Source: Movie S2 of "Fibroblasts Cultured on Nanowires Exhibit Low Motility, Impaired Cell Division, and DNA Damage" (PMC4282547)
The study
The authors culture L929 mouse fibroblasts, an immortalized line, on gallium phosphide (GaP) substrates carrying vertical nanowires of three lengths, and on flat control substrates, and use label-free live imaging to follow how the cells behave on each.

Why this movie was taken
It is one of the two flat controls, showing cells on plain GaP without nanowires (the other control is polystyrene). Cells were left to adhere for 24 h before filming in a closed flask at 37 °C. It is a single-panel phase holographic time-lapse (633 nm laser). There is no fluorescent label: the grey-to-green scale at left gives cell thickness in µm (-1.42 to 5.25), green being the thickest. The clock is printed in minutes, 0 to 1494 min (about 25 h). Images were captured at 1 min intervals according to the methods; the file may show fewer distinct frames. A ruler in µm is printed at the top (0 to 534.3).

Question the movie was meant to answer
How do the fibroblasts move, change shape and divide on a flat GaP surface over about a day?

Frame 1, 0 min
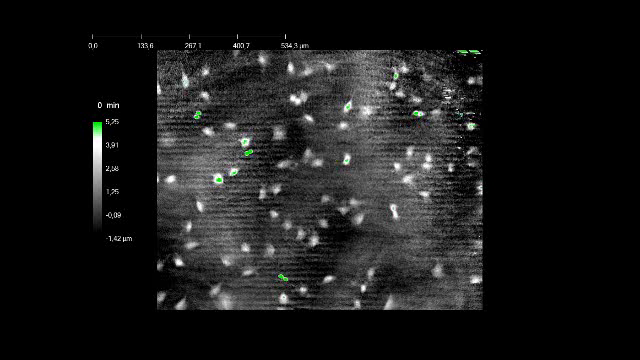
L929 fibroblasts, a day after seeding, are living on bare, flat GaP, with no nanowires to grip or avoid. Each cell normally holds such a surface through integrin adhesions, pushes out a thin lamella by actin polymerization, and pulls its body and tail forward by myosin contraction. To divide, it loosens those adhesions, rounds up under cortical tension, splits, and lets the daughters respread. Contrast here comes from the phase delay through each cell, converted to thickness, so spreading should thin a cell and rounding should thicken it. The movie will test how freely these cells migrate, reshape and divide on flat GaP, as a baseline for the nanowires.

The population starts sparse, with roughly 80 cells, mostly separate, leaving ample room to move and proliferate. Most are attached and moderately spread, low mounds some 20–30 µm across; their thinnest lamellae are probably lost in the background. A few are tapered, suggesting polarity. A minority reach the top of the thickness scale. Among these, several compact doublets are probably daughters in or just after cytokinesis, though two touching rounded cells would look similar. Single thick cells could be entering mitosis, poorly spread or detaching; only their later behaviour can tell.

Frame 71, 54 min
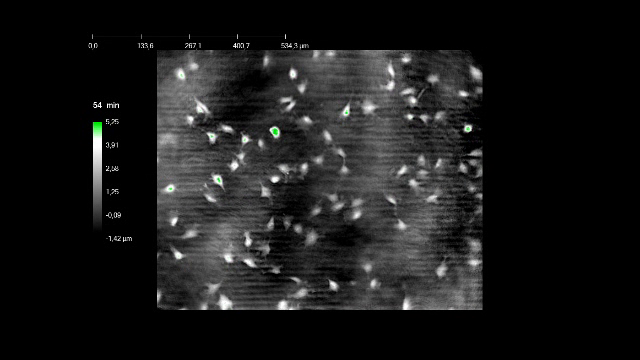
Several fibroblasts are finishing division and returning to a migratory state. The initially tall doublets flatten, and their partners move apart, supporting the earlier reading that most were daughter pairs. In the right-centre pair, the bodies separate from roughly 25 to 75 µm while a thin strand persists, probably a stretched intercellular bridge or a trailing retraction fibre. A thick single cell above centre resolves into two linked bodies over about half an hour, a probable division within this interval. Such daughters normally re-form integrin adhesions and crawl in opposite directions, which stretches the bridge before abscission.

Left of centre, a broad, low cell rounds up abruptly within the last 10 minutes or so, a candidate for mitotic entry. A nearby tall cell instead keeps its height and grows a tapered tail, so height alone does not mark mitosis. Many other cells now look pointed or branched, suggesting active protrusion, although the sharper image exaggerates this change.

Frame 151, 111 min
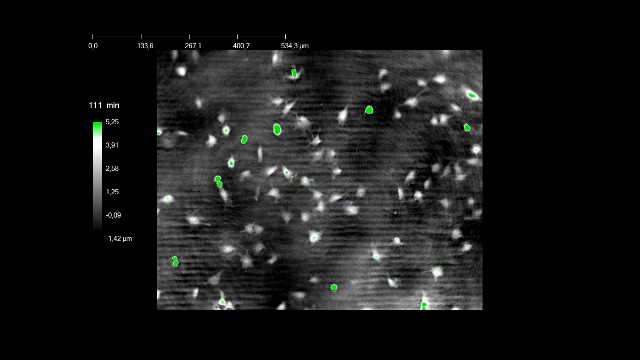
Several fibroblasts now pass through mitosis in turn. The cell that rounded just before 54 min is a clear sphere by 63 min and two-lobed by 84 min. Three more on the left side, spread or tapered at first, pull in their extensions, round up and pinch into paired lobes by 90–99 min. They take roughly 15–30 min from sphere to doublet, so flat GaP permits adhesion release and cleavage. Cortical actomyosin tension and swelling probably drive the rounding, and a contractile ring the pinching. One of the three is probably the tailed tall cell described earlier, so its height may have marked approaching mitosis after all; the tail could have been a retraction fibre.

These left-side pairs remain tall and touching at 111 min, so respreading has barely begun. Two other cells, above and below centre, have newly rounded, probably entering mitosis. A round cell at the far right, by contrast, stays tall without dividing; it may be arrested or poorly attached.

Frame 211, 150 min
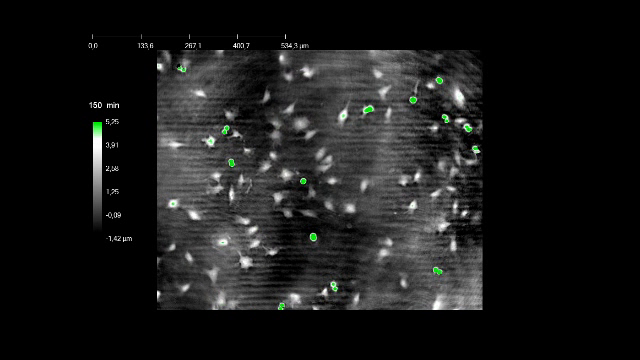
Division now accelerates across the population: about 14 tall rounded cells or pairs stand at 150 min, against roughly 9 at 111 min. Replating may have partly synchronised the cell cycle, but that is a guess.

Both cells that had newly rounded by 111 min cleave by about 123 min. The far-right round cell becomes two-lobed by 117 min, so it was mitotic, not arrested or poorly attached as I suggested. Toward the lower right, a spread, tailed cell contracts, is spherical by 129 min and cleaves by 144 min, probably when its contractile ring closes after anaphase. A cell below centre that rounded at about the same time is still undivided, so mitotic timing varies. Another, at upper right, rounds while keeping a long thin tail, probably a retraction fibre that keeps it anchored.

The earlier left-side pairs flatten and separate between about 117 and 150 min, consistent with daughters rebuilding adhesions and protruding lamellae. The first of them, two-lobed since 84 min, loses its visible waist and flattens as one mound by about 123 min, but two bodies joined by a neck part again by 138. The daughters were probably pressed together, so a vanished waist alone does not mean failed division. Respreading thus lags visible cleavage by roughly 20–40 min.

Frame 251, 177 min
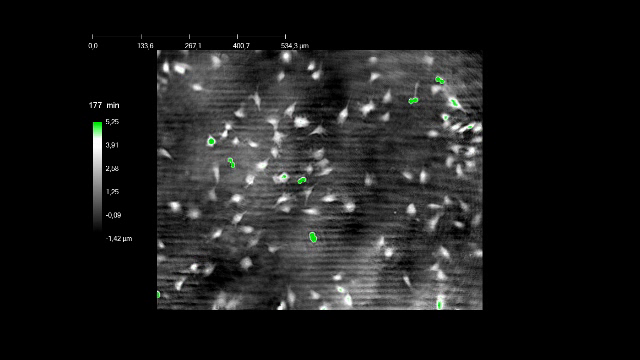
Mitoses begun earlier now finish, and respreading outpaces new rounding: fully rounded, tall cells or pairs fall from about 14 to 8. The cell below centre that was still undivided cleaves by 156 min, the central sphere by 162 min, and two upper-right spheres by 168 min. One of those two keeps its long tail through cleavage, and its daughters separate roughly across the tail. In other adherent cells, retraction fibres help orient the spindle, but this single visible fibre evidently did not align the division along itself.

The lower-right pair, cleaved by 144 min, stays tall until about 171 min, then flattens within minutes. One left-side pair and one at upper left also lose height and separate late in the interval. This delay followed by fast flattening fits mitotic cortical tension relaxing as integrin adhesions re-form, though neither is visible here.

A spread cell at left thickens steadily and rounds up, probably entering mitosis. A broad central cell thickens only in its middle and remains spread, so thickening alone does not commit a cell to division.

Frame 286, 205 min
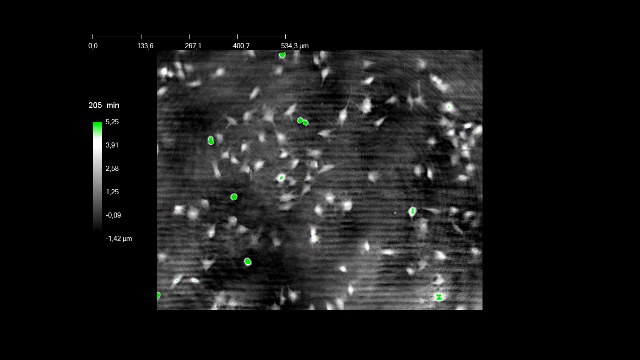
A new set of fibroblasts enters mitosis while the previous daughters reattach. The thickening left-side cell does become a sphere and is two-lobed by 205 min, confirming mitotic entry. A spread cell above centre rounds by 183 min and cleaves at about the same time, some 20 minutes later. Rounding itself is faster: a polygonal cell at lower left becomes a compact sphere between 183 and 189 min, and another above it follows by 195 min. Both remain undivided, probably while their spindles assemble.

The pairs below centre, at centre and at upper right lose height and loosen between about 192 and 202 min, roughly 25–45 min after cleavage. The tailed cell's daughters spread where that tail was anchored, each now carrying a thin process in its direction; retained fibres may guide respreading.

The broad central cell rounds further by 189–195 min, then appears lower without dividing, though a background shift between frames could contribute. Its fate is unresolved.

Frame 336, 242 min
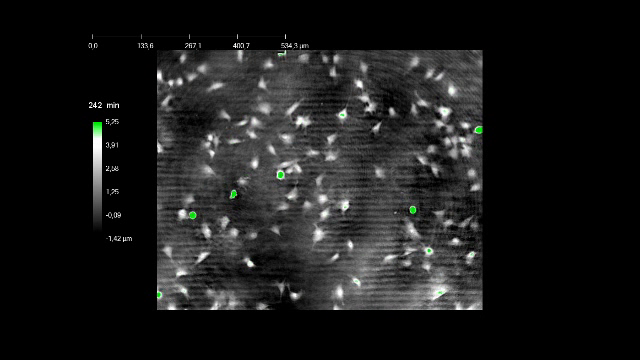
Mitosis keeps a steady tempo as one cohort cleaves and another rounds up. The two spheres left undivided at 205 min both split: the lower-left cell is two-lobed by 211 min, and the one above it elongates, then cleaves by 217 min. Each takes roughly 22 minutes from rounding, a similar timing that probably reflects spindle assembly and checkpoint release before the contractile ring closes.

The pairs above centre and at left stay tall until at least 229 min, then flatten and spread by 242 min, 35–40 minutes after cleavage. The lower-left daughters also lose height, while the later pair remains compact, as expected if adhesion recovery follows mitotic exit.

New spheres form at right by 223 min, at left between 223 and 235 min, and at the far right by 242 min; all are probable mitotic entries. The broad central cell did not settle lower as I suggested: it is tall again by 211 min and stays rounded but undivided for over 30 minutes, perhaps because of delayed mitosis or weak adhesion.

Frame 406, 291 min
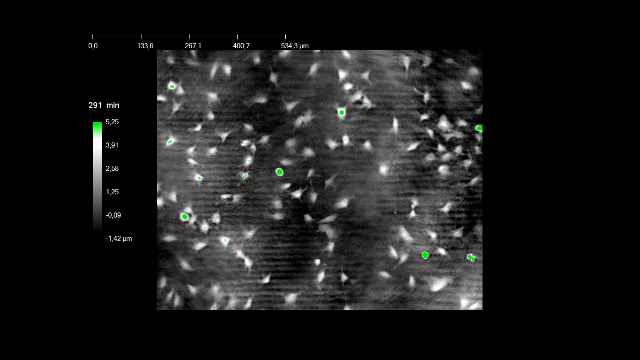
Cells already committed to mitosis finish it and reattach, while fewer new cells enter. The right-hand and left-hand spheres are both two-lobed by 252 min. The left daughters stay tall through 276 min and have dropped by 282 min; the right pair follows by 291 min, leaving two small, aligned bodies that are probably still joined by a bridge. The compact pair at left flattens by about 264 min and becomes two spread cells by 276 min. Respreading thus again follows cleavage after roughly 30–45 min, as expected if cortical tension must relax before adhesions rebuild.

At lower right, one cell rounds by about 258 min but remains undivided, while its neighbour rounds later and is two-lobed by 291 min, so mitotic duration varies. The broad central cell has now stayed tall for some 80 min without cleaving, and only lately becomes a clean sphere. It may have thickened long before entering mitosis, though arrest or weak adhesion remains possible. The tailed cell above centre loses its long tail after 276 min, probably by retraction.

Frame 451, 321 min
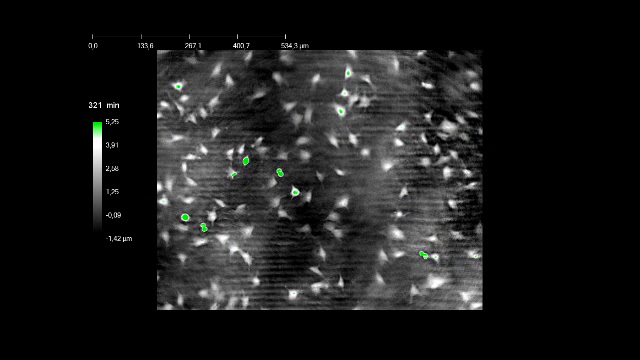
The central cell that had stayed tall for so long was mitotic after all: it remains a sphere to about 306 min, elongates by 312 and is two-lobed by 321. It had begun to thicken in its middle around 160 min and has stayed tall since about 211, so some 155 min passed between first thickening and cleavage. Since it became a clean sphere only late, mitosis itself was probably much shorter. At lower left, a star-shaped cell withdraws its processes, is spherical by 306 min and two-lobed by 321, only some 15 min later. The lower-right sphere, round since about 258 min, cleaves by 306. This spread probably reflects differences in how long spindle attachment holds off anaphase.

The lower-right neighbour, cleaved by 291 min, loses height by 321, again about 30 min later. The left-hand sphere beside the new pair remains undivided.

Two more cells near the centre thicken while still attached, one spindle-shaped and one star-shaped with shortening processes; both are candidates for mitotic entry. The tall angular cell above centre instead flattens somewhat without dividing, so height is reversible.

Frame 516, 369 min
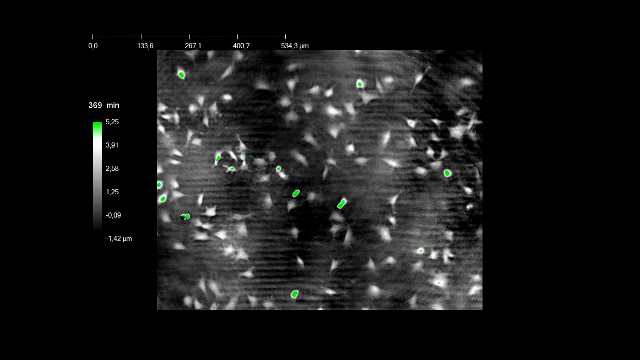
Both candidates from 321 min were entering mitosis. The spindle-shaped cell cleaves by 339 min. The star-shaped one becomes a sphere by 330 and is two-lobed by 351. A spread cell to its lower right goes faster: it is only thickening at 330 min, rounded by about 336 and a doublet by 351. The left-hand cell is far slower. It has been a clean sphere since about 309 min and stays undivided until about 363, becoming two-lobed by 366–369, with one lobe briefly reading dark, probably a phase-unwrapping error. Mitotic duration therefore varies several-fold, probably with how long the spindle checkpoint delays anaphase.

Daughter cells re-spread after a similar delay. The lower-left pair flattens by 351 min, and the spindle-shaped cell's daughters between 360 and 369, each about 30 min after cleavage. The central pair takes nearly 50 min, and one sister lowers before the other, so adhesion recovery is probably controlled locally in each daughter.

Cells at the bottom and far right have rounded but not cleaved, the bottom one since about 340 min. The brief thickening of many upper-right cells at 330 min reverses and reflects a background shift.

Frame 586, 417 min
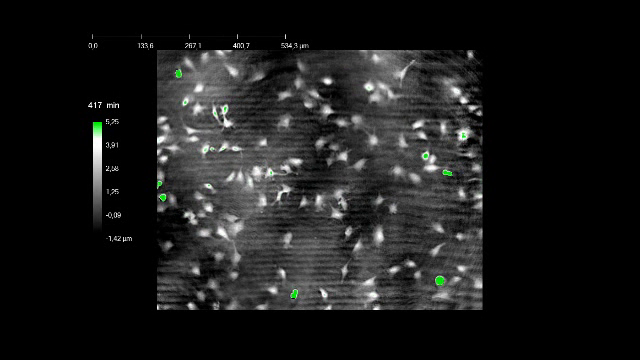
The fibroblasts keep cycling through mitosis and reattachment, and sister cells flatten at clearly different times. In the pair right of centre, cleaved by 351 min, one daughter lowers by about 378 while the other stays tall until after 399. The central pair lowers one sister by 384 and both by 393, then sends out branched processes. The left pair shows two full lobes by 378, supporting the unwrapping-error reading, and its sisters flatten one after the other between 399 and 408. Such asymmetry supports local control, perhaps by how much retained adhesion each daughter inherits.

The far-right cell, tall since about 350 min, becomes two-lobed by 400–408, and the bottom one, tall since about 340, only by 414–417. They thus spend roughly 50 and 75 min rounded, again probably set by the spindle checkpoint. A large star-shaped lower-right cell thickens slowly and by about 405 min is an unusually wide sphere, roughly 25 µm across, possibly a polyploid cell. A cell at right also thickens, a candidate for entry. The upper-left sphere's outline becomes irregular, but phase errors there leave its cleavage uncertain.

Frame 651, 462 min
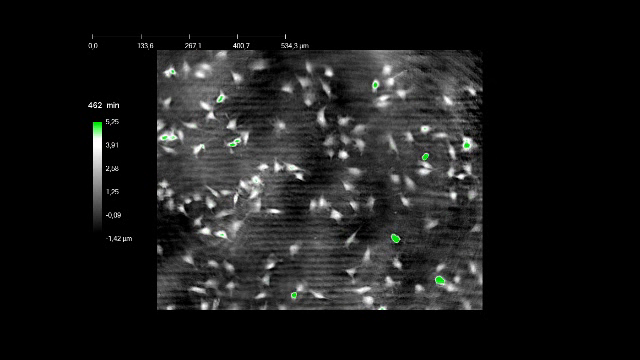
Mitotic cells finish cleaving and reattach, and older daughters disperse, but two divisions look abnormal. Right of centre, a spread cell rounds between 426 and 435 min and is two-lobed by 456. By 459–462 min the cleft has become shallow again and the outline is a single oval, so its furrow is probably regressing. The unusually wide lower-right sphere develops about three lobes between 435 and 447 min, then loses them and is a single body at 462. A multipolar furrow that fails would look like this, although phase errors blur the middle frames.

Other divisions are ordinary. The far-right pair flattens first, by about 447 min, roughly 40 min after cleavage. The bottom pair follows unevenly: one daughter is low by 462 min while its sister stays tall, supporting local control of readhesion. The left sphere is two-lobed by 426 min and has flattened by 462, and the uncertain upper-left sphere also resolves into two bodies, so it did divide. The right-hand candidate becomes a clean sphere by about 447 min and is elongating at 462, probably in anaphase.

The branched central daughters part by 426 min and end roughly 120 µm apart. Renewed adhesion and actin-driven protrusion probably power this migration, turning division into dispersal.

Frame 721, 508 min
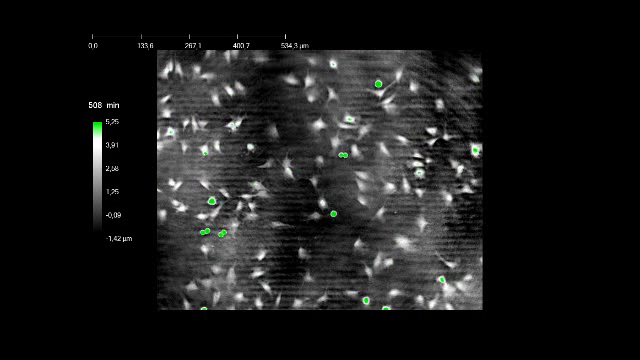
One mitosis fails while others run normally. Right of centre, the cell that had furrowed by 456 min never separates: it remains a single irregular tall body, drops between about 498 and 502, and by 508 is one broad spread cell. Its cytokinesis probably failed, which would leave a binucleate cell, though nuclei are not visible here. The large lower-right body regains a single round outline by 465–468 min, then flattens too; whether it produced separate daughters remains unclear.

Two neighbouring cells at lower left thicken by 477 min, are spheres by 486 and cleave by about 498 and 508. Their near-synchrony suggests they are sisters from an earlier division sharing cell-cycle timing, though their lineage is not shown. Above right of centre, another cell rounds by 477 and becomes two-lobed only at 508, about 30 min later.

A central cell shows that entry has two phases: it thickens by 471 but stays angular until 495, then is a clean sphere by 508. Adhesions probably persist until they are released rapidly. The tall upper-right cell follows a similar course. A branched cell nearer the centre thickens around 486, then lowers without dividing.

The right-hand cell elongating at 462 cleaves by 471, and its daughters flatten by 495. The last tall bottom sister flattens by 477, well after its partner.

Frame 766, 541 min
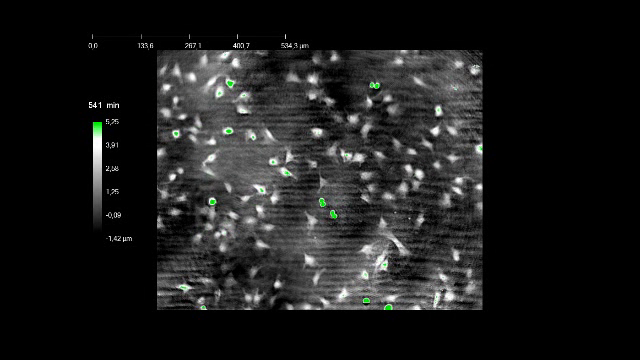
The fibroblasts are closing one round of divisions on flat GaP while a few new ones begin. The central sphere cleaves by 520 min and the upper-right one elongates by 532 and is two-lobed by 538, confirming that both were mitotic. A cell beside the central pair is faster: still spread at 520, it is a large rounded body by 526 and two-lobed by 541, so its spindle probably satisfied the checkpoint quickly.

Older daughters readhere. The two neighbouring lower-left pairs, cleaved at about 498 and 508 min, flatten by 526 and 538 min, so both take close to 30 min and keep their 10 min offset. The pair above right of centre follows by about 540. Within these pairs readhesion seems timed from cleavage rather than set by chance, although sisters elsewhere have flattened unevenly. Right of centre, the cell whose furrow regressed stretches into one long body by about 530 min and shows no second daughter, supporting failed cytokinesis.

Below the lower-left pairs, a cell thickens by 526 min, then lowers into a tapered shape without dividing, probably a contraction during migration. The left-hand sphere stays undivided throughout. Two upper-left cells also thicken, possible mitotic entries, though a background shift there adds uncertainty.

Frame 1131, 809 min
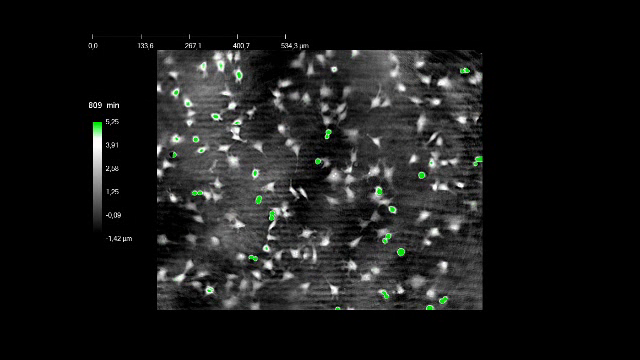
More fibroblasts are in mitosis at once than at 541 min: about 18 tall mitotic cells or pairs stand at 809, against roughly 9 then, while the detectable cells rise only from about 130 to 150. Partial synchrony could explain the excess. The left-hand sphere left undivided at 541 cleaves by about 572 min.

Mitosis keeps its tempo. Two pairs of neighbours, one left of centre and one at right, are spheres at 616 min and all cleave by 631. Other neighbours differ. Left of centre, one cell is spherical by 760 min and cleaves by 775; the cell beside it begins thickening earlier, near 737, is a clean sphere only by 769 and cleaves at about 800. A shared environment therefore does not fix mitotic length; each cell's own adhesion release and spindle checkpoint probably do. Above centre, another cell thickens while still attached, is a sphere by 775 and cleaves by 793. Below that one, a pair cleaved by about 769 has one low sister by 809 while the other stays tall, again suggesting local control of readhesion.

The right-of-centre cell whose furrow regressed near 460 min is still a single, unusually broad cell, drifting toward the lower right without rounding again. At lower right, an unusually large sphere stays undivided.

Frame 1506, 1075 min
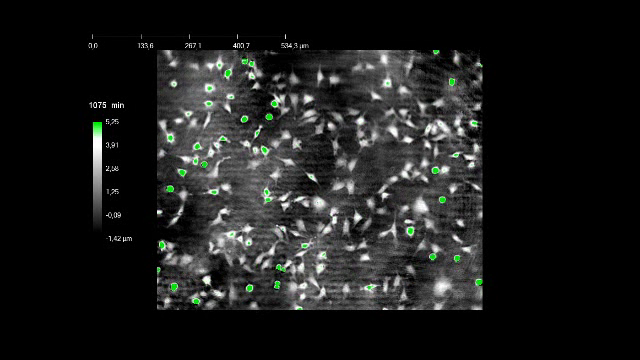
The fibroblasts keep proliferating in a much denser field, with roughly 20 tall rounded cells or pairs at 1075 min, close to the 18 at 809. Because attached neighbours are now more numerous, the mitotic fraction is probably no higher. Local clusters remain beside open GaP, so crowding has not visibly stopped division; they probably reflect repeated division outpacing dispersal.

Two neighbouring spheres at lower centre stay round from at least 1029 to about 1066 min, then both become two-lobed by 1072. Such synchrony could reflect a shared lineage, though neighbours at 809 diverged. Left of and above centre, another cell has been a sphere since about 979 min and is still undivided at 1075, over 90 min later, probably a prolonged checkpoint arrest. The central pair, cleaved by about 1032, stays tall until 1066 and flattens by 1075, so readhesion keeps its roughly 40 min delay.

New rounding is still abrupt: a bottom cell becomes tall between 1066 and 1072, and an angular right-hand cell is spherical by 1066. Three unusually broad cells stay spread: one at the centre with a thick middle, one at right, and one at lower right that can be followed back to the division that failed near 460 min. Failed cytokinesis may thus explain such cells, though nuclei cannot be identified here.

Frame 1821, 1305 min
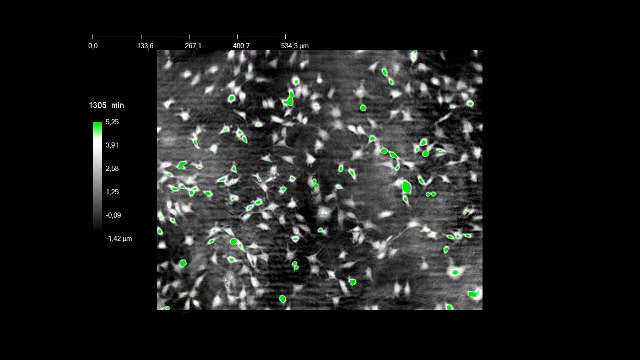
The fibroblasts still divide in a crowded field, but fewer do so at once: only about 10–12 clearly rounded cells or pairs stand at 1305 min against roughly 20 at 1075. Cohort timing could explain this, or growth may be slowing as cells crowd and the closed flask's medium ages.

Mitotic length varies widely. The sphere left of and above centre, round since about 979 min, finally cleaves by 1155, roughly three hours later, so even a long arrest can end in division. A tapered central cell pulls in, is spherical by 1281 and two-lobed by 1302, about 20 min later, while a sphere at lower centre stays round from at least 1260 and cleaves only by 1302. A neighbouring pair, cleaved by about 1266, stays tall past 1293, then one sister lowers by 1302, the usual uneven readhesion after some 40 min.

The broad right-hand cell contracts between about 1131 and 1171 min into a very large tall body, roughly 25 by 35 µm, and never cleaves, becoming elongated and irregular. It comes from one spread cell, not a pile; a polyploid cell in prolonged mitosis or a partly detached one would both fit. The broad central cell remains undivided some 230 min on, with two small thickness peaks in its middle by 1281, slightly favouring two nuclei.

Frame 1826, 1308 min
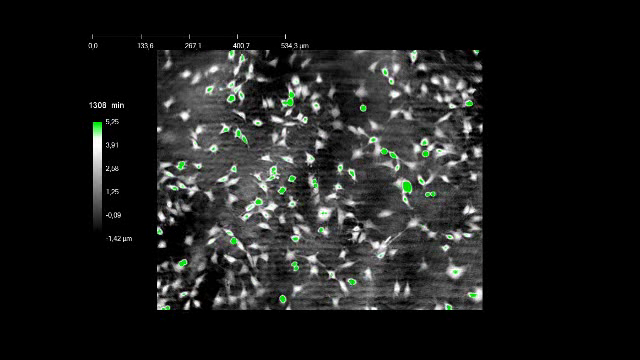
A fibroblast at lower left passes through cleavage in these three minutes: still a compact sphere at 1305 min, it is elongated and two-lobed by 1308. Ingression of the furrow is thus fast compared with the 15–40 min cells often spend rounded beforehand. Anaphase elongation and contractile-ring closure probably drive it.

Left of centre, two neighbouring angular cells and one just below them become taller and more compact, candidates for mitotic entry. Their smoother outlines favour real rounding, but many upper-left cells gain height together while the left-hand chain loses it. That pattern is a background shift, so these entries need confirmation.

Other mitotic cells hold their state: the sphere at the end of the left-hand cell chain stays undivided, and the lower-centre doublet stays tall, as expected so soon after cleavage. The broad central cell still shows paired thickness peaks, which modestly supports two nuclei. Spread cells barely move, so crawling is slow beside cleavage.

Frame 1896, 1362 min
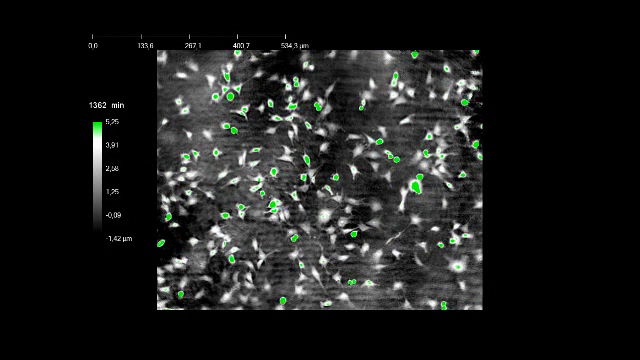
Mitosis continues in the crowded fibroblast layer, again with variable timing. An attached cell below the broad central one becomes a sphere by about 1327 min and is two-lobed by 1362, some 35 min later; one above centre rounds by then too but cleaves by 1347. A lower cell, already rounded at 1308, splits between 1353 and 1362, while the bottom sphere stays undivided throughout, probably because spindle checkpoints release anaphase at different times. Beside the large right-hand body, a tapered cell rounds by 1327 and has not cleaved.

The lower-centre doublet lowers one sister by 1327 and both by 1338, again uneven readhesion.

The left-of-centre candidates from 1308 stay angular and mostly lower by 1347 without cleaving, so those entries are unsupported; a background shift contributes. The broad central cell shows three or four small peaks around 1338, weakening my two-nuclei reading: multiple nuclei, a lobed nucleus or prominent nucleoli would also fit.

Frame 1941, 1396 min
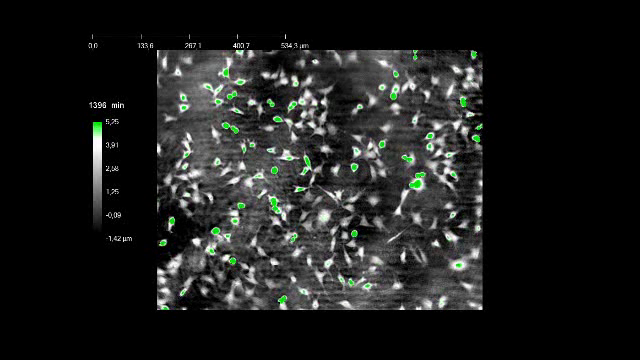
Mitosis completes in a burst: about 18–20 tall rounded cells or pairs stand at 1396 min against 10–12 at 1305, so the dip I linked to crowding or ageing medium looks more like cohort timing. Three upper-left to upper-centre spheres all stay round to about 1390 min, then are two-lobed by 1396. They did not enter together: one was still spread and oval at 1362 and rounded by about 1370, a typical 25–30 min mitosis, whereas another had been tall and compact since about 1315, some 75 min. The tapered cell beside the large right-hand body cleaves by about 1380, some 50 min after rounding, and the bottom cell, rounded since about 1281, only by 1390, after more than 100 min. Two other spheres, left of centre and right of centre, remain undivided, consistent with checkpoints releasing individually.

Reattachment is again abrupt: a doublet above centre stays tall to 1383 and is low by 1390, while a nearby pair lowers one sister first.

Right of centre, one thick cell flattens without dividing as its star-shaped neighbour contracts, a candidate for entry. The broad central cell stays spread and undivided.

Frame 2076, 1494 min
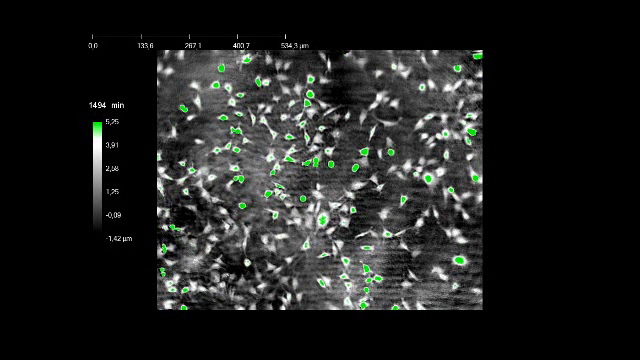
The fibroblasts end the film still cycling, with spheres, cleaving cells and reattaching daughters side by side in the crowded layer. An upper-left sphere, round since at least 1443 min, becomes two-lobed by 1485, while one left of centre cleaves by 1461 and its daughters remain tall. The right-of-centre candidate is a sphere by 1443 and elongates only at 1494, probably in anaphase. Entry can also be gradual: an angular cell above the broad central one keeps its corners for some 25 minutes, then is spherical by 1485, probably as adhesions finally release. A lower-left doublet lowers one sister by 1473 and the other by 1485, again uneven readhesion.

The broad central cell thickens in the middle after 1467 without dividing, though background brightening contributes. The lower-right cell whose furrow regressed near 460 min also remains single, about 17 hours later. The large right-hand body is compact again, but shows no cleavage.

Across 25 hours, detectable cells rise from roughly 85 to well over 200. Flat GaP therefore supports repeated detachment, cleavage, respreading and dispersal, with occasional failed division, a baseline for the nanowires.

